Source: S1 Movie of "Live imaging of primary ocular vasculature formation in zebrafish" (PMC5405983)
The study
The authors use time-lapse multi-photon microscopy of living transgenic zebrafish embryos, with gene expression staining and serial-section reconstruction, to describe how the first blood vessels of the eye are built and where each comes from.

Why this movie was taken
It is the basic dorsal-view record of the eye and head region in one living Tg(flk1:EGFP)k7 embryo, with no experimental treatment of vessel growth. EGFP (shown in grey) marks endothelial cells, whether or not they have formed an open tube. The embryo is anaesthetised with tricaine; pigment is suppressed with PTU or by the albino mutation (which one is not stated for this movie). Single panel: rostral is down and the embryo's right side is on the left of the image, so the left eye, the main region followed, is on the right. Images come from z-stacks taken every 18 min for 27 h, starting at the 18-somite stage; playback is 6 frames/s. No clock or scale bar is visible in the two frames supplied, and no scale is given.

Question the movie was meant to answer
Where do endothelial cells appear in the head and around the eye, and how do the vessels there extend, branch and connect over time?

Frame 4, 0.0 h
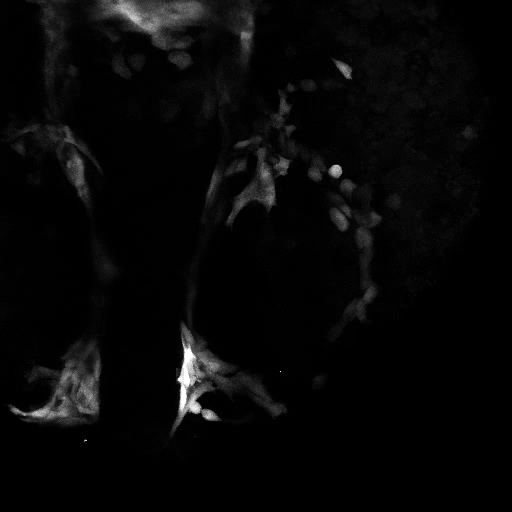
The first vessels of the zebrafish head and eye are being assembled from scattered endothelial precursors. flk1 encodes a VEGF receptor, so the EGFP reporter marks endothelial-lineage cells before they form tubes, and signal alone does not show an open vessel. From other zebrafish work, angioblasts from the anterior lateral mesoderm gather in paired midbrain and rostral clusters, then migrate, sprout and join into the cranial vessels, with circulation starting at roughly 24 hours of development. The growing eye needs its own supply, and this untreated recording asks where its endothelial cells come from and how they connect.

At the 18-somite stage, this network is still patchy. Dense rostral clusters lie on both sides of the forebrain, probably the rostral organizing centres, and a second pair lies further back, probably the midbrain centres. Faint strands run between them along the brain, most continuous on the left. Cells in the left clusters extend tapered processes, suggesting migration or sprouting. A loose chain of rounded and elongated cells curves around the lateral side of the left eye region, whose interior is nearly free of labelled cells. Some isolated round cells could be migrating angioblasts or early myeloid cells. The caudal midline sheet may include endocardial precursors.

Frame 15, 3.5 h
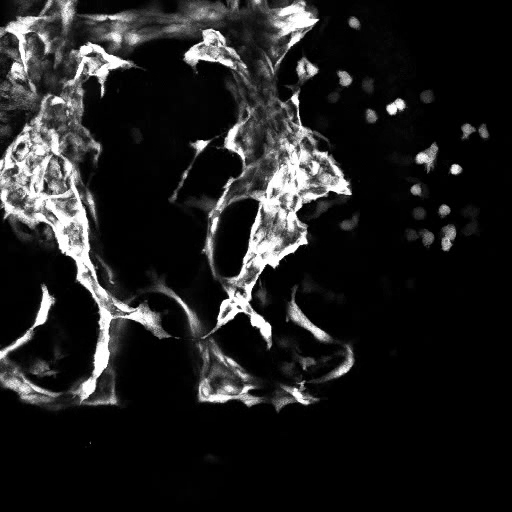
The head's separate angioblast clusters are joining into a network, apparently by collective migration and sprouting. From each midbrain cluster, a cohesive cord advances rostrally along the brain. On the embryo's right, it meets a cell reaching back from the rostral cluster, joining by about 2.5 h. The left cord forks at its tip from about 1.6 h, one tip turning to the midline and the other heading for the left rostral cluster; a medial strand later rejoins the cord around an unlabelled gap. By 3.5 h, a fine process all but bridges the midline, probably guided by VEGF and filopodial contact. A separate, deeper process from the left rostral cluster also arches across from about 2 h. Signal strengthens throughout, consistent with accumulating reporter and added cells, but open lumens are not demonstrated.

The rostral clusters also send arms laterally and back beneath both eyes. The arms lie in the ventral slices of this recording, as expected for cells bound for the optic fissure; in other zebrafish, anteriorly migrating rostral cells form the optic artery and central hyaloid vessels (PMC4406013). The lateral chain I linked to the left eye instead scatters into separate, rounded cells farther out, more consistent with early myeloid cells spreading over the yolk than vessel assembly.

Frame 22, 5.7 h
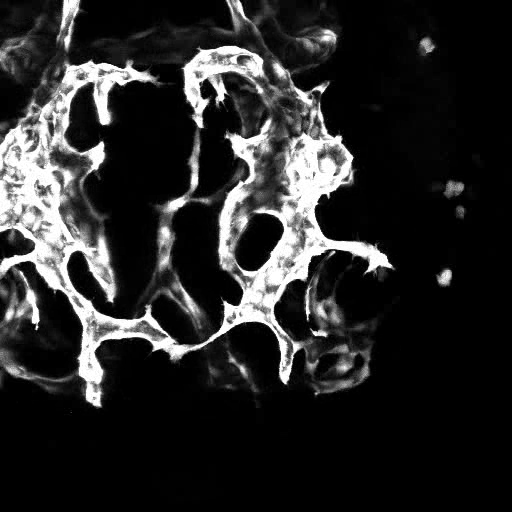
Endothelial cells are turning tentative contacts into stable connections. The filopodial thread across the midline has thickened into a continuous cord by about 4.7–5.0 h, probably as cells moved along it and strengthened their junctions. A rostral spur on this bridge has largely retracted by 5.7 h, so not every protrusion is kept.

The dimmer, ventral midline arch grows a stalk caudally, which meets cells from the left medial strand at about 5.0 h. Those cells also extend caudally and reach the curved hindbrain-side sprout by 5.7 h. This chain, assembled from several sources, may prefigure the basal communicating and basilar arteries; no flow is shown.

The left eye is now supplied at two depths. The midbrain cluster sends a filopodia-tipped branch laterally over the eye, well extended by 4.7 h and probably the dorsal radial vessel, which in other zebrafish sprouts from the midbrain channel (PMC4406013). Beneath it, the rostral arm reorganises from about 4.4 h into a tapering crescent and, rostral to it, a ring of cells around a strand, perhaps an optic vein forming around the optic artery. Fewer round cells remain, but a depth shift could contribute.

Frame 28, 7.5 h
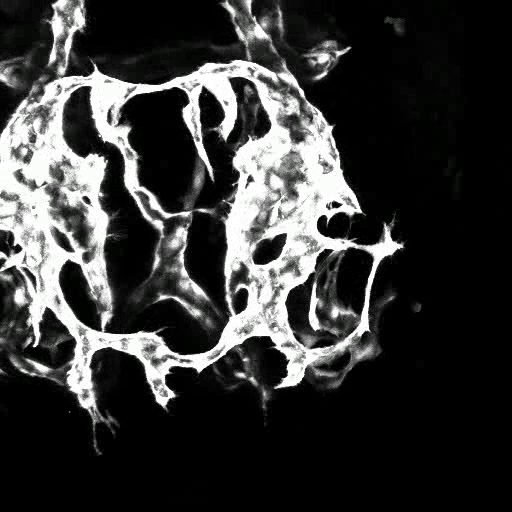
The endothelial network is closing loops as sprouts from opposite sides fuse. At the caudal midline, the left and right arches reach toward each other and form a continuous bridge by about 6.9 h. The midline stalk puts out a new process from its caudal end at about 6.0 h, and this meets a descending sprout from the embryo's right arch by 7.2 h. The older chain from the stalk to the left hindbrain-side arch dims, through thinning or depth.

The stalk broadens, and the new right connection shows paired edges around a dim core, suggesting a lumen or two parallel cells.

Over the left eye, the midbrain-derived branch turns rostrally at about 6.0–6.3 h and fuses by about 6.9 h with a process reaching out from the rostral limb of the left midbrain cord. Both sides of this superficial loop therefore trace to the midbrain cluster; the rostral cluster's arm lies deeper and is not the partner. This agrees with photoconversion work deriving superficial eye vessels from the midbrain channel (PMC4406013). Filopodia persist at the loop's turn, probably sensing VEGF for another branch. Rostrally, a new sprout leaves the midline bridge, while the right rostral cluster extends long filopodia.

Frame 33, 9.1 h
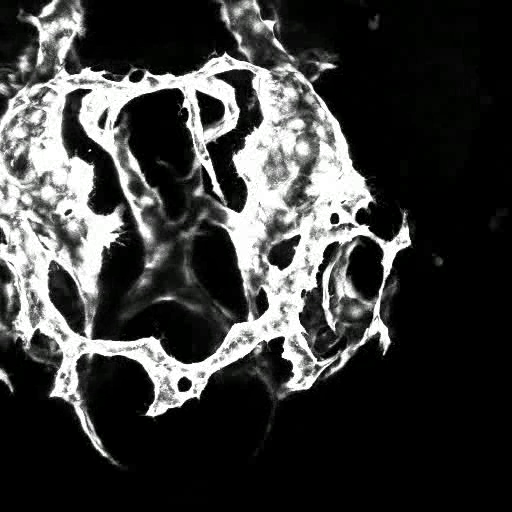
The endothelial network is now strengthening some of its connections and closing smaller loops. The thin link from the midline stalk to the left midbrain cluster is reinforced: a second strand joins beside it from about 7.8 h, and by 9.1 h a broad limb stands there. Opposite it, the right cluster pushes out a blunt, filopodia-tipped outgrowth toward the stalk, probably seeking the matching contact. The stalk and its right caudal limb widen around dim cores, strengthening the case for lumens without proving them.

On the left caudal side, a hooked sprout meets its straight neighbour, whose tip extends to the left link. At the rostral bridge, neighbouring protrusions fuse around a gap that then shrinks, as if separate strands are merging.

Below the bridge, the right rostral cluster consolidates its branching filopodia into one long process curving medially around the front of the forebrain; a fainter left counterpart mirrors it, suggesting shared guidance. Over the left eye, the loop sprouts at its rostrolateral corner. Beneath it, the crescent that grew from the rostral arm thickens around an unlabelled disc, possibly the lens, and is joined by a band toward the lateral limb. These deep cells, at least partly of rostral origin, could be hyaloid precursors.

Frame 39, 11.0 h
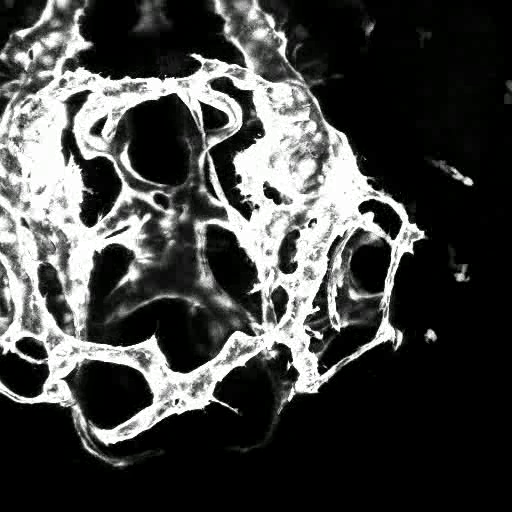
The endothelial network is completing its bilateral plan by turning sprout tips into connections. The right midbrain outgrowth reaches the midline stalk at about 10.0 h and becomes a broad limb, supporting my guess that it was seeking a partner to match the left link. Its filopodia probably gave way to junctions; a slit remains, so strands may still be merging. Just caudal to this, a process crosses between the stalk's caudal limbs and thickens, leaving a smooth-edged ring by 10.7 h. A smaller gap beside it shrinks, consistent with remodelling of a plexus.

Rostrally, the midline bridge's sprout elongates toward the embryo's right and by 11.0 h appears to reach the curved forebrain process, while the bridge's small gap almost disappears. A new filopodium points left.

The right eye's lateral branch joins the rostral cluster by about 10.4 h, mirroring the left loop. On the left, filopodia between loop and midbrain cluster become an arch by 11.0 h, suggesting a second ocular connection. Lumens and flow remain unproven.

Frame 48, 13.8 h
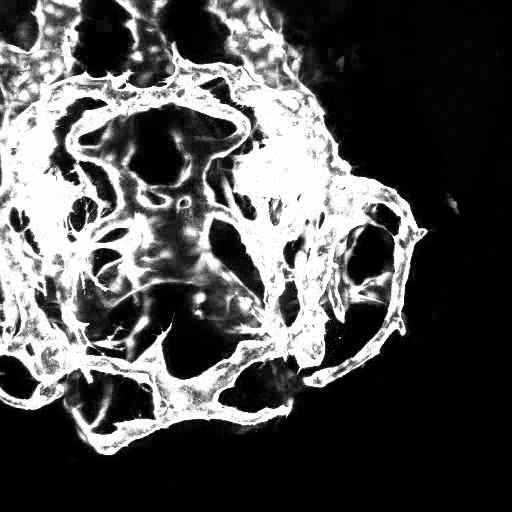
The endothelial network is now shifting from building new links to enlarging some and thinning others. The rostral bridge's left filopodium became a thick sprout by 11.9 h, and by 13.8 h its tip, bearing filopodia, lies just short of the left rostral cluster, mirroring the right limb. Below the bridge, the two forebrain processes approach across the midline and form a continuous deep arc by about 13 h, completing a second, ventral crossing in front of the forebrain.

The caudal arches widen into symmetrical, smooth-edged loops with paired edges while thin strands inside them fade by about 13 h, probably because cells join the larger channels, though depth could contribute. The midline ring persists, and the gap beside it keeps a crisp rim. The right midbrain limb still sends branching filopodia into its neighbouring gaps.

Around the left eye, the loop thickens, favouring lumen formation. Its second midbrain connection broadens while the original branch beside it thins, so by 13.8 h the newer route is several times wider, probably by cells moving into it. The loop's rostral end now looks blunt and may have turned deeper or detached. Deeper cells bridge the rostral side of the possible lens.

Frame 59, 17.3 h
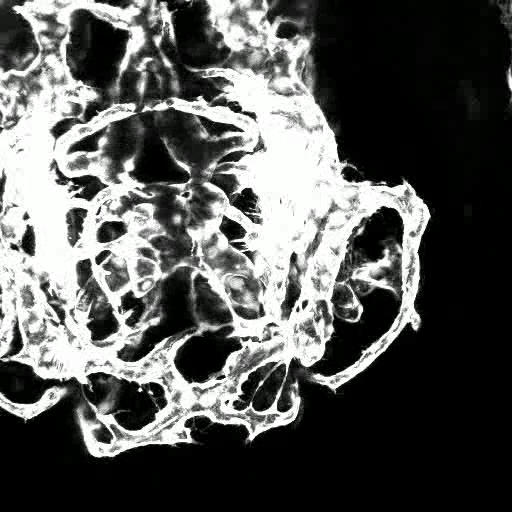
The brain's vessel network has entered a new round of sprouting while redundant links are pruned. On the right, the midbrain limb's filopodia give rise to a stout sprout that advances rostrally from about 15 h and reaches the rostral vessels by 16.0 h. A comb of fine filopodia lines its medial side, then largely disappears as cross-links form a ladder-like plexus, possibly early central arteries drawn in by neural VEGF. Comparable combs appear on the left by 17.3 h.

The rostral bridge's left sprout meets thin processes from the left rostral cluster by about 15.1 h. Its caudal spur turns left and joins another process by about 16.0 h, enclosing a round gap.

Around the left eye, the original midbrain branch is pruned: it draws out to a thread by about 15 h and is gone by 16.6 h, leaving the newer, more caudal connection as the loop's only visible midbrain link. In other zebrafish, one or two such sprouts form and one is often pruned (PMC4406013). Flow may have favoured the wider route, but cell rearrangement alone could do this. The lateral corner also loses its filopodia and becomes smooth. A deeper process beside the possible lens swells around a dim core, suggesting a lumen.

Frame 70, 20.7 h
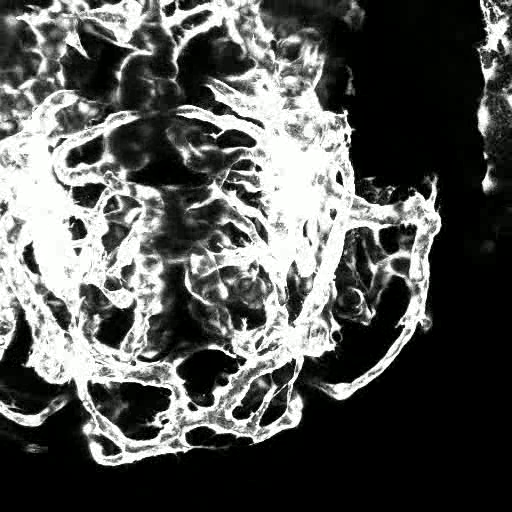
The endothelial network is extending a second wave of sprouts into the brain while trimming its plexus into discrete vessels. On the left, the medial filopodial combs thicken from about 18.5 h into several stout, parallel sprouts. A more rostral fan becomes a band reaching the medial strands by about 20.1 h, so filopodia here seem to scout routes that cell bodies then follow, probably toward neural VEGF. On the right, the earlier ladder loses many fine rungs and resolves into fewer, broader cords.

Rostrally, opposing processes from the bridge meet by about 20 h, enclosing a new oval gap.

Around the left eye, the loop's medial limb narrows into a straight, smooth-edged tube, while its caudolateral corner grows a new filopodia-tipped sprout. Deeper cells lengthen into struts that join the lateral limb through an arch, suggesting a link between superficial and deep ocular vessels, though overlap in depth could mimic it. The pouch beside the possible lens persists around a ring-like profile, consistent with a lumen; flow remains undemonstrated.

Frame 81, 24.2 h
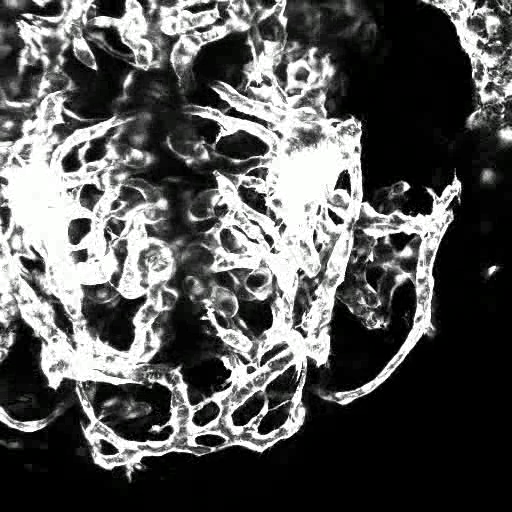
The brain's second-wave sprouts are maturing into discrete, probably hollow vessels. On the left, the parallel sprouts widen into smooth-edged cords, and from 21.3 h a ring sharpens among them and persists, as expected for a tube seen end-on as it passes deep into the brain. A similar round profile sits on the right, strengthening the case for central arteries with lumens, though flow is still not shown. A rounded, filopodia-bearing bulge near the left rostral junction (22.0 h) gives way to an elongated segment by 24.2 h. Across the caudal midline the signal fades, from pruning or because the growing brain carries vessels deeper.

At the left eye, the loop's caudolateral sprout grows longer and stouter. The pouch beside the possible lens dims around 21.3–22.3 h, then returns as a broad, ragged sheet, so changing depth probably explains the dip. Its arch to the lateral limb persists, favouring a real link between deep and superficial vessels. Rostrally, new filopodia project outward from the bridge.

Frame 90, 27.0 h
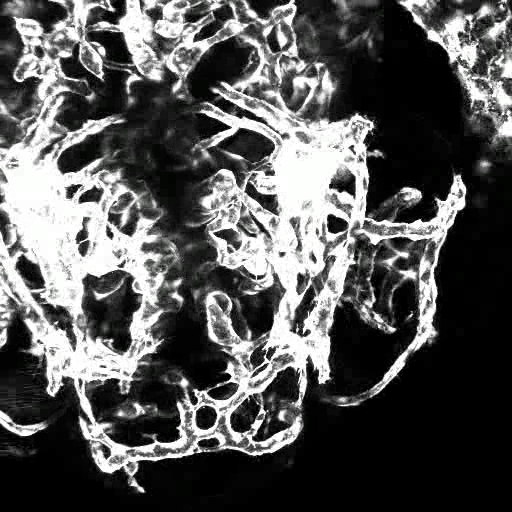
The endothelial network is still remodelling at the end of the recording, thinning some routes while sprouts elsewhere mature. Rostrally, the limb joining the right midbrain side to the midline bridge, solid until about 24.2 h, fades at its corner from about 24.5 h and stays mostly dim, leaving a filopodia-bearing stump by 27.0 h. The loss lasts over two hours, which favours pruning, although a bend moving deeper would look alike. Beside it, a gap rounds into a smooth ring, and the outward filopodia at the bridge's right corner become a stouter, beaded sprout, so cell material follows the scouts.

On the left, the elongated brain sprout broadens into a blunt sac with paired edges by 26.1 h, suggesting a lumen behind a leading tip. The round profiles I read as end-on tubes fade, on the left by about 25.4 h and on the right by about 26 h, so they may have been bends or swellings, or tubes that moved out of view.

At the left eye, the ragged sheet resolves into slender struts, probably as cells condense into discrete vessels. A blunt process caudal to the loop lengthens, while the loop itself and its corner sprout persist. Flow remains undemonstrated.

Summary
Flk1-positive endothelial cells gather in clusters, send out cords and filopodia, fuse where these meet, and then enlarge some links and lose others. At 0.0 h paired rostral and midbrain clusters flank the brain. By about 2.5 h the right clusters had joined, and by about 5 h a cord crossed the midline. A caudal arch closed by about 6.9 h. Over the left eye, a midbrain branch met a process from the same side's midbrain cord by about 6.9 h, closing a superficial loop. Beneath it, an arm from the rostral cluster became a deep crescent. By 11.0 h the midline stalk was linked to both midbrain clusters, and by about 13 h paired rostral processes had met in a deep arc around the forebrain.

From about 12 h, arches and loops widened as thinner strands faded. The loop gained a second midbrain connection by about 11 h; this became the main route, and the original branch was lost by 16.6 h. A second wave of sprouts entered the brain from about 15 h on the right and 17 h on the left, probably as central arteries. Deep ocular cells became slender struts by 27.0 h. VEGF probably guides the sprouting and flow may shape the pruning, but neither was measured. Paired edges around dim cores suggest lumens without proving them.

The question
The movie answers this partly. Head vessels extend mainly from the rostral and midbrain clusters (0.0–5.7 h). Eye vessels appear at two depths with different visible sources. The superficial loop arises from the midbrain side: a lateral branch, probably the dorsal radial vessel (4.7 h), and the rostral limb of the midbrain cord, joined in the 7.5 h frame. The deep crescent grows at least partly from the rostral arm (by 3.5 h), as the ventral slices of this recording show. This fits photoconversion work that derives superficial vessels from the midbrain channel and central hyaloid vessels from the rostral cluster (PMC4406013). The 11.0 h frame shows the bilateral plan, with its left rostral link still missing until about 15.1 h. The 20.7 and 27.0 h frames show brain sprouting and the remodelled rostral bridge.

Whether midbrain cells also join the deep vessels is unresolved here. Depth overlap leaves the arch between deep and superficial vessels, and the loop's rostral end, uncertain. Flow and vessel identity are not shown.

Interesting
1. The loop's caudolateral corner sprouts twice: it carries filopodia from 7.5 h to about 14 h, is smooth from about 15.7 to 18.8 h, then sends out a longer sprout from about 19.5 h that persists to 27.0 h. Tip-cell behaviour may be switched off and on again by changing local VEGF, or a new cell may take the lead. I am confident of the pause, not the cause. Test: VEGF in situ, nuclear labels, brief VEGF-receptor inhibition, and longer imaging.

2. The eye's first midbrain branch is replaced by a later neighbour, which widens from about 11 h while the original thins to a thread and disappears by 16.6 h. In other zebrafish one of two such sprouts is often pruned (PMC4406013), and pruning of another eye vessel depends on flow differences between neighbours (PMC3795766). Cell migration into the wider route could also explain it. Test: combine labelled blood cells and endothelial nuclei, and repeat in embryos without heartbeat (tnnt2 knockdown).

3. The two sides reach a similar plan in different orders: the stalk links left at about 5.0 h and right at about 10.0 h, but the rostral bridge connects right first (about 11.0 h, then 15.1 h). Connection timing may be stochastic, with shared cues fixing the destinations. This is one embryo, so consistency is unknown. Test: score link order in many embryos, and ablate one sprout.

